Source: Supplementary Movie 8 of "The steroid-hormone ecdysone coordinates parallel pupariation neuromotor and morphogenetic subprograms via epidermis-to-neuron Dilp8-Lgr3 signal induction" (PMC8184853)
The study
The authors film Drosophila melanogaster third-instar larvae as they turn into a puparium (the reshaped, hardened larval cuticle), and test what the peptide hormone Dilp8 and its receptor Lgr3 do in this innate behaviour.

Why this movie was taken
It is part of the basic description of the pupariation motor program. One whole larva carries the calcium sensor GCaMP6f in its muscles (mhc»GCaMP; green, brighter when muscle calcium rises, as in contraction). It appears to be a control-type animal, but the exact genotype and whether the view is dorsal or ventral are not stated. Such larvae were filmed in small chambers under blue LED light, normally at 10 frames per second. Single panel, marked 4X speed; no clock or scale bar. Printed labels name the behavioural stage; GSB means glue spreading behaviour. Small ">" marks beside the animal in some frames are annotations. Lighting is uneven across the chamber, so brightness can also change with position.

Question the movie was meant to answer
Where and when does the muscle calcium signal change during pupariation, and how do body shape and position change with it?

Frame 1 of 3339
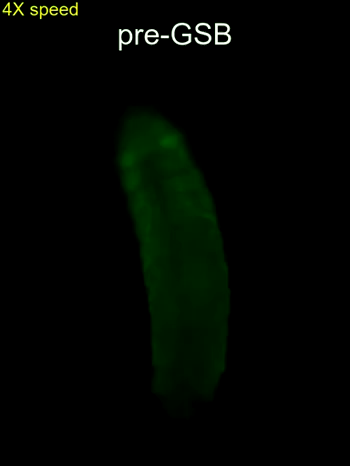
The body wall of this larva is a hydrostatic machine: segmentally repeated muscles anchored to the cuticle squeeze a fluid-filled cavity, so coordinated contraction can shorten, widen or bend the whole animal. Motor neurons depolarise these muscles, calcium rises in their fibres, and GCaMP6f driven by mhc reports that rise. In crawling larvae the activity usually travels as segmental waves. At pupariation, ecdysone signalling ends wandering and the same muscles are turned to a new job, reshaping the soft cuticle before it hardens and spreading salivary glue that fixes the puparium to its substrate. The study asks how Dilp8, acting through Lgr3, governs this program; here, in an apparently control animal, the question is when and where the muscles are recruited.

At this moment the larva is labelled pre-GSB and is still long and slender, not yet barrel-shaped. Its muscles show mostly low calcium signal, with no strong body-wide contraction. Two brighter patches lie on either side near the tapered, probably anterior end, and fainter signal follows the flanks with hints of segmental borders. The patches could be locally active muscles, but dense overlapping fibres or uneven light could also produce them; a single frame cannot separate these.

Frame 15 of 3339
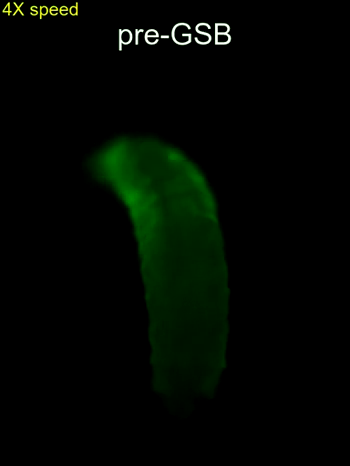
The larva swings its front end sharply to one side by recruiting the muscles of its anterior segments while the rest of the body stays quiet. GCaMP signal first rises in a band across the front, joining the two earlier patches, while the body is still nearly straight. The front then bends and holds the turn, with signal strongest along the inner side of the curve. This fits one-sided contraction of longitudinal muscles, which shortens that flank and bends the fluid-filled body.

Fibres bunched on the inner side would also look brighter, but the rise before the bend favours a real calcium increase. The outer flank brightens too, less strongly, perhaps through co-contraction that stiffens the front or because the body rolls slightly. The rear two-thirds stay dim and barely move, probably anchoring the turn.

In crawling larvae, similar head sweeps accompany exploration and reorientation, so this is probably flexible larval movement rather than puparium shaping. It also strengthens the reading of this end as anterior.

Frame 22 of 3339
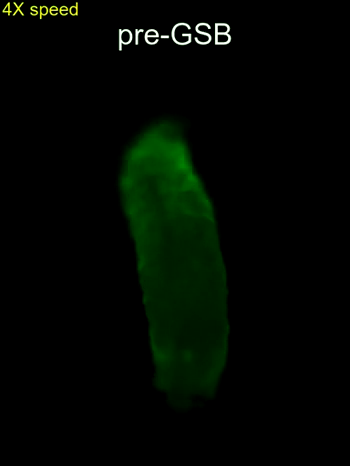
The larva ends its turn with a brief, body-wide muscle activation, then relaxes with its front nearly realigned. As the bend opens, GCaMP signal jumps on both flanks of the anterior segments. It is strongest in discrete blocks on the formerly outer side, as expected if longitudinal muscles there shorten to pull the front back while the inner flank lengthens. Smaller patches also light up along both posterior flanks, so the rear, quiet during the bend, is now recruited too, perhaps to brace the body.

Even the mid-body brightens, which could include scattered light or an illumination change, but the separate, segmentally spaced patches argue for real calcium rises. The signal then falls back nearly to its earlier level, leaving a modest glow in a blunter front, probably because the head has partly retracted. This is a phasic, reversible contraction: no lasting shortening is evident, and no travelling wave can be resolved.

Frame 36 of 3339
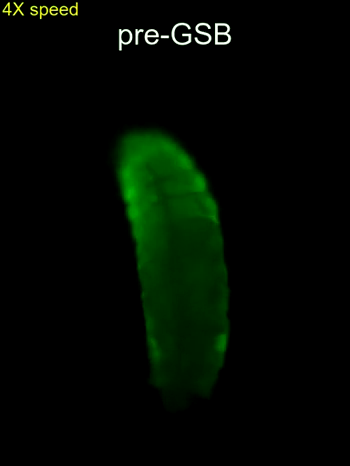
The larva's front end, tipped slightly past straight as the first turn opened, draws back and leans again toward the side of that first turn; then muscles on both flanks co-activate. Muscle calcium rises along the same flank that lay on the inside of the earlier bend, which again fits longitudinal shortening on that side. The lean is mild this time, close to the slight curve the body had at the start, so one-sided drive is probably weaker or more nearly balanced. The opposite anterior flank brightens in separate segmental blocks, while the tip partly re-extends. This co-contraction probably stiffens the front and holds its position.

Near the rear, a patch on each flank also brightens late, the outer one most clearly, while the muscles between stay dim. Active ends with a quiet middle argue against a single peristaltic wave passing along the body, although a fast wave could be missed. The rear patches may reflect bracing of the tail. On the outer flank the anterior glow stops sharply at a segment border, suggesting segment-restricted recruitment, though the border was already visible and could partly reflect muscle layout. The body remains slender, so no lasting reshaping has begun.

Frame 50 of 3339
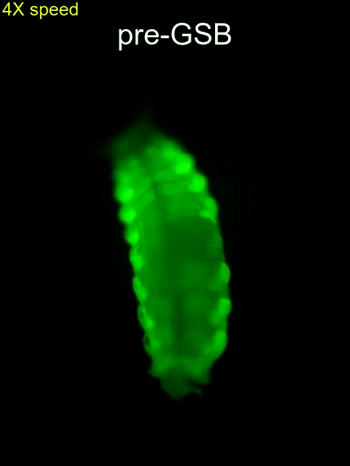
The larva now contracts its body-wall muscles nearly all at once and holds the contraction. Early in the interval, GCaMP signal surges along both flanks from front to rear, and the smooth outline becomes scalloped as muscles bulge between segment borders. That shape change argues against an illumination jump. The tail end tightens and draws slightly forward, while dim, pointed projections appear at the front, possibly the anterior spiracles pushed outward by rising internal pressure around a retracted head. Those projections then partly withdraw as the muscle signal fades only slightly.

Co-contraction of both sides should pressurise the fluid-filled body rather than bend it, unlike the earlier head swings, and it outlasts the earlier brief body-wide burst. No wave is resolved, though the onset could hide one. One flank stretch behind the sharp anterior border stays dim even now, so that border more likely reflects muscle layout, expression or optics than the segment-restricted recruitment I suggested earlier. It is too early to call this lasting remodelling.

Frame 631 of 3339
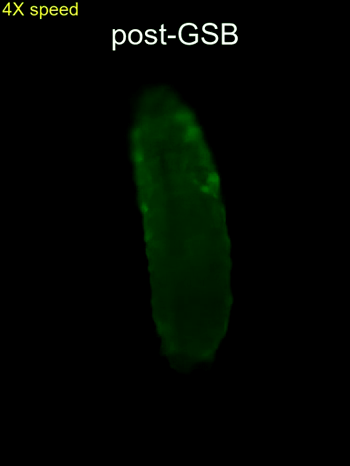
The larva goes through glue spreading and comes out with a slow contraction rhythm that starts in the front half and later recruits the rear. Before spreading, its muscles hold a second, longer whole-body contraction that shortens the body by about 15% and widens it by a similar amount; the relaxed body afterwards stays several percent shorter than at the start.

During the stage labelled GSB, the drive becomes spatially ordered. A band of high muscle calcium, on both flanks and across the midline, appears in the front, then the middle, then nearer the tail, and a second band follows. This suggests front-to-rear waves, although fast steps could be missed. As the band reaches the rear the front re-extends, and the whole animal ends about a sixth of a body length farther forward. Rear contraction is probably pushing fluid, and then the body, forward over the glue, though glue is not visible. Three brief whole-body contractions close the stage.

After a quiet spell, bursts return about every 70 movie frames. The first light mainly the front half and a small tail spot; rear flank muscles and the tail band join later, until the latest burst involves the whole body, front slightly first. It scallops the outline and fades slowly, longest in a few anterior flank muscles. The body now stays in place, which fits adhesion by glue and a stiffening cuticle, though neither is directly visible.

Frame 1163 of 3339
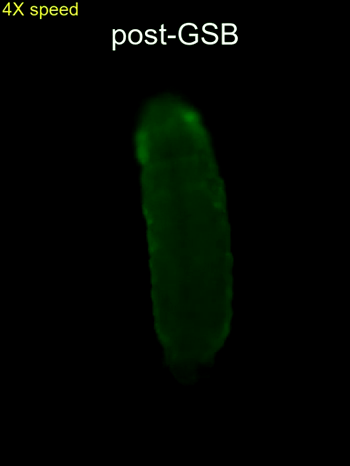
The larva is still running the same post-GSB program, cycling between quiet muscle and body-wide contraction many cycles later, so these contractions are a sustained, repeating output and not a brief after-effect of glue spreading. The interval between bursts has shortened from about 65 to about 50 movie frames, and the rear flanks now fire at least as strongly as the front. In the latest cycle, calcium rises first in the anterior patches and the rear flank blocks, then in the middle and the tail band, and falls more slowly. The tail band also flashes alone between bursts, so it probably has a partly separate drive.

Some bursts last longer, and in these the anterior patches light at the onset and then go dark while the rest of the body stays active. The patches are glowing again around the latest burst. Their loss during contraction makes real calcium activity likelier than simply thick, overlapping fibres.

The scalloped outline and drawn-in tail return at the peak, yet overall length and width hardly change. The muscles are probably working nearly isometrically, pressurising the body against a cuticle that resists further shortening. Relaxed body length is about the same as before, so little new shortening has accumulated, and the tail sits only slightly farther back. That fits maintenance or fine shaping of the form already reached, though cuticle stiffness is not visible here.

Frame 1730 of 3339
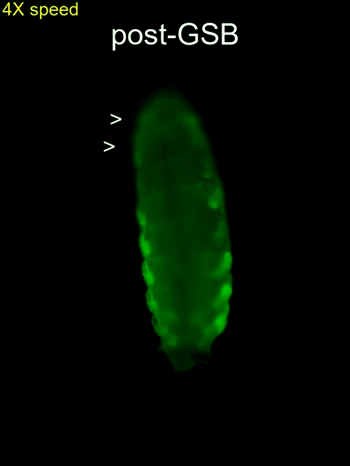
The larva enters another long contraction in which the middle and rear segments stay strongly active while the front muscles fall quiet, a pattern that has already come once in this interval, near frame 1330, among ordinary bursts. First, a weaker burst lights the anterior patches and both rear flanks but leaves the middle dim, then fades to baseline. A second, stronger burst follows, with calcium rising almost together along both flanks and the outline turning scalloped. The anterior patches join at the onset, then dim and blur within about a dozen frames, at the level the added marks point to, while the segmental blocks behind them stay bright.

That front muscles are first recruited and then go dark inside one contraction suggests that motor output to them is actively cut off, perhaps by inhibition, though moving out of focus could contribute. Rear pressure would then act on a relaxed front, which could push fluid into it. Between bursts, the body looks slightly shorter than before, so reshaping remains slow.

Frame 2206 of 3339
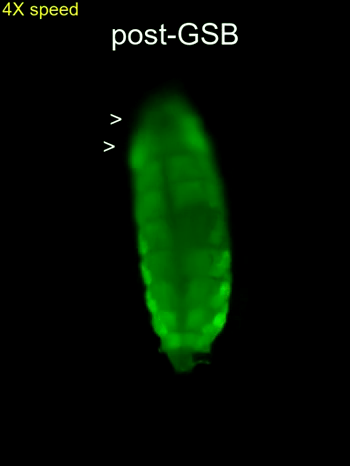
The larva now sends activity from front to rear along its flanks, then ends the cycle with a whole-body contraction. This pattern grew up after the long, front-silent contraction ended. Anterior muscles came back on, and weak bursts in the front and rear flanks then alternated with strong body-wide ones, one strong burst about every 57 movie frames; over several cycles the weak phase became a sequence. In the latest cycle, anterior flank muscles keep a high calcium signal after the burst while the rear goes dark and its outline smooths. Signal then spreads back through successive segments, somewhat unevenly between the two sides, until the rear flanks glow and the front is dim. Nearly all visible muscle then lights together, including broad segmental blocks either side of the midline that were dim before, and the rear becomes scalloped. Motor circuits probably alternate between sequential and synchronous segmental output.

The front patches join this burst, so the quiet front at frame 1730 was one phase or variant of the rhythm, not a lasting loss of anterior drive. One mid-body block stays dim in both bursts, suggesting a fixed local difference in muscle or reporter. Overall shape and position barely change, consistent with work against a resisting cuticle.

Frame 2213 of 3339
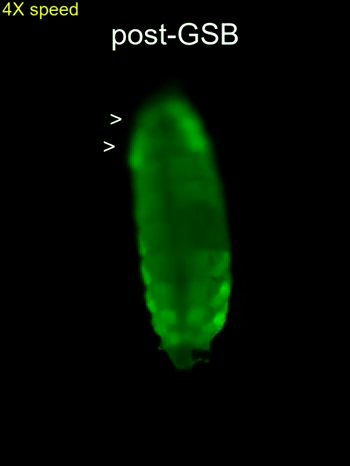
The larva is coming out of its whole-body contraction unevenly: the middle relaxes first, while both ends stay active. Muscle calcium falls in the broad blocks either side of the midline through the front and middle segments, and their borders blur. The rear flanks fade less and keep their scalloped outline, with paired blocks near the tail still visible, so these muscles are probably still under tension. The tail tip draws very slightly forward even as the tail band dims, which fits force outlasting or lagging the calcium peak.

The anterior flank patches do the opposite, growing brighter and better defined, with one extending toward the tip. Loss of scattered light from the middle could sharpen them, but would not brighten them, so anterior motor drive is probably rising again, though a shift in focus could contribute. This resembles the persistent anterior activity after the previous burst and may begin another front-to-rear sequence. The body's length and width barely change.

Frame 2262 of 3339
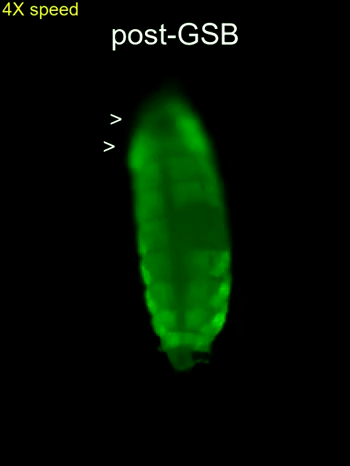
The larva repeats the whole cycle, so the front-to-rear sequence followed by a synchronous burst now looks like a recurring motor pattern. The anterior rise noted at frame 2213 did open that sequence: as the rear relaxes and smooths, calcium stays high in the anterior flanks, then appears in successive segmental blocks behind them. One flank runs ahead, with small rear spots lighting while the other still has activity nearer the front, so the two sides are probably only loosely coupled in this phase.

Nearly all muscle then falls silent, including the anterior patches, whose near-disappearance further supports real calcium activity there. Only the tail band stands out, either as the sequence's end or the next burst's first sign. Both flanks and the paired midline blocks then light together, suggesting a shared drive across segments. The tail extends slightly in relaxation and draws in again at the burst, while overall shape is unchanged. The same mid-body block stays dim, again favouring a fixed local difference.

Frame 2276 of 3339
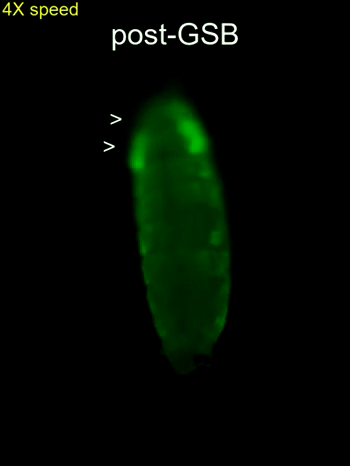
The larva relaxes its middle and rear muscles while the anterior flank muscles stay active, the same handover that followed the two earlier bursts. Calcium falls first in the paired midline blocks and tail band. The rear flank muscles hold their signal longer, especially on one side, before they too dim, the scalloped outline smooths and the tail extends slightly. Meanwhile the anterior patches sharpen and one clearly brightens, so motor drive there is probably sustained or renewed while it is withdrawn behind.

Small spots also appear behind the brighter patch, and one discrete flank muscle lights in the mid-body while its neighbours stay dark. This may be the start of another front-to-rear sequence, led by one flank, but no continuous spread is visible yet. That muscle lies within the block that stayed dim during earlier bursts, so I must narrow my fixed-difference explanation: at least one fibre there has working reporter and can be recruited.

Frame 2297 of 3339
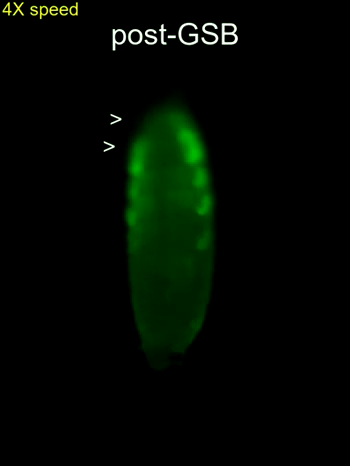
The larva is running activity down its front half while the rear stays quiet, and its posture changes suddenly as well. Behind the still-active anterior muscles, calcium rises in successive flank blocks, more distinctly on the leading side, where the lone mid-body muscle fades and then relights. This supports the expected front-to-rear sequence, but so far the activity stops at mid-body, probably because posterior motor neurons have not yet been recruited.

The tail band flashes while the middle is still mostly dark, and a weaker glow recurs later. That weakens my frame 2262 reading of it as the sequence's end or a burst's first sign; it may have partly independent drive.

The rear also swings sideways about the front without the body bending, and the front then draws back, slightly shortening the animal. A cut in the movie could explain the abrupt swing; if it is real, the glue and cuticle do not yet hold the larva as firmly as I inferred.

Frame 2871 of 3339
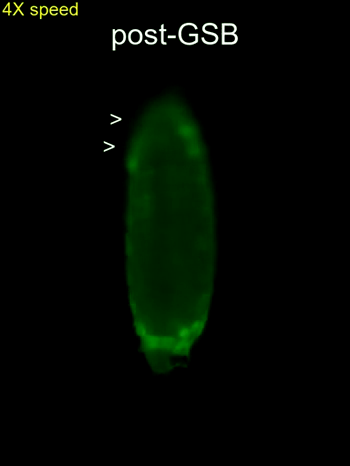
The larva is still running the post-GSB rhythm many cycles later: a synchronous whole-body burst, a handover to the front, then activity travelling rearward. After the latest burst, calcium fades first in the broad blocks of the middle and rear, while the anterior patches brighten and extend toward the tip. Discrete flank muscles then light progressively farther back, with one side again slightly ahead, and the sequence now reaches the rear flanks and tail band as the front dims and the middle falls almost silent. So the sequence that stopped at mid-body at frame 2297 does run on to the tail.

The preceding cycle also went from rear flanks to tail band, then straight to the burst, so the band can mark the sequence's end and may help trigger the next burst. In several cycles of this interval, however, the band also flashes once earlier, soon after the burst, while only the front flanks are active. That early flash cannot be the end of a wave and fits the partly independent drive suggested at frame 2297.

Body position and outline have barely changed since the abrupt swing, so the larva is probably held firmly again, with little net reshaping. Continued contractions may maintain pressure or shape while the cuticle hardens, though hardening is not visible.

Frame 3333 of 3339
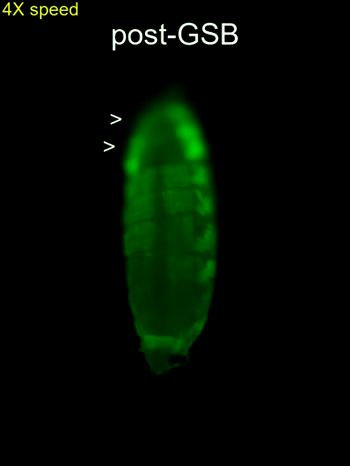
The larva still runs the post-GSB rhythm near the end of the movie: activity travels from front to rear, a synchronous burst follows, and the front then stays active. Calcium moves back along the flanks, one side ahead, and gathers in the rear flanks and tail band as the rest falls nearly silent. Both sides then light together, most strongly in the rear. The middle fades first, then the rear, while the anterior muscles stay bright and the next sequence begins.

The paired blocks either side of the midline also hold calcium in the front half and dim roughly from front to rear, so the sequence probably recruits them as well as the flanks. In crawling larvae, front-to-rear waves drive backward movement; here the body stays in place, so a related circuit may be working against a glued, stiffening body wall.

The cycle lasts about 48 movie frames on average, with single cycles from roughly 36 to 60, slightly faster than the 54 or so around frame 2262. A central rhythm is probably still pacing the bursts, with some cycle-to-cycle freedom. The last few bursts stay bright in the rear for longer than earlier ones. Length and width are unchanged, so any remaining shaping is too slow to see here.

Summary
The larva is a muscle-driven hydrostat: motor neurons raise muscle calcium, contraction squeezes a fluid-filled body, and the cuticle determines whether this bends, shortens or only pressurises it. Pre-GSB, the larva swings its front (frames 15–36), then holds two body-wide contractions (near frames 50 and 85–121). During GSB (about frames 139–211), bands of muscle calcium pass from front to rear, probably as two waves, the animal shifts forward by about a sixth of its length, and brief whole-body contractions close the stage.

Post-GSB bursts begin mainly in the front half (from about frame 240) and involve the whole body by about frame 600. Some long bursts lose their anterior activity midway, up to about frame 1765. Afterwards a new cycle builds up: anterior muscles stay active, activity passes rearward, and both flanks contract almost together (2206–3333). Between bursts the late body is about a tenth shorter and wider than at frame 1. Repeated pressure probably maintains and slowly shapes it while the cuticle hardens, though hardening, glue and Dilp8–Lgr3 signalling are not visible.

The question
The movie answers this largely, but as correlation. Muscle calcium is one-sided at the front during pre-GSB bends (15, 36), rises along both flanks during shortening (50), and travels as bands from front to rear in GSB. Post-GSB it rises in bursts: first in the front half, then body-wide, then body-wide bursts alternating with front-to-rear spread (2206, 2262, 2871, 3333; partial at 2297). The tail band also flashes between bursts, sometimes twice per cycle, so it is not only the end of a wave.

Most shortening happens before and around GSB; the relaxed body then lengthens slightly, and from about frame 1000 slowly shortens and widens. Single late bursts scallop the outline and draw in the tail, with little lasting change. The animal turns abruptly and rigidly near 2290, either a real shift or a cut. Absolute timing is uncertain, and nothing here shows which contractions reshape the cuticle.

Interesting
1. The rhythm changes speed more than once. Bursts come about every 72 movie frames just after GSB, 62 by frames 600–900, 50 by 900–1700, then 57 (1800–2260) as front-to-rear sequences appear, and 48 later. Adding a travelling phase may first lengthen the cycle; changing excitability or sensory feedback could also act. I am confident of the values, less of the cause. Measure intervals in timestamped recordings of several larvae, then silence proprioceptors.

2. In the long bursts near frames 913, 1081, 1330 and 1730, anterior muscles fire at onset and are then switched off while the rest stays contracted. A second larva filmed the same way shows one such burst. These may push fluid into a relaxed front, and the last one precedes the front-to-rear pattern here. Confidence is high for the pattern, low for the function or for its being a switch. Track front shape and calcium in more larvae, and activate anterior motor neurons during these bursts.

3. Relaxed body length falls by roughly 7% and width grows by about 9% between frames 630–900 and the end, too little per cycle to notice by eye. This suggests slow ratcheting against a stiffening cuticle. The larval cuticle is known to contract lengthwise and expand sideways when the puparium forms (PMC5226733). Confidence is moderate, because brightness, focus and a change of pose near 2290 affect the outline. Track fixed cuticle landmarks, measure stiffness, and delay tanning.

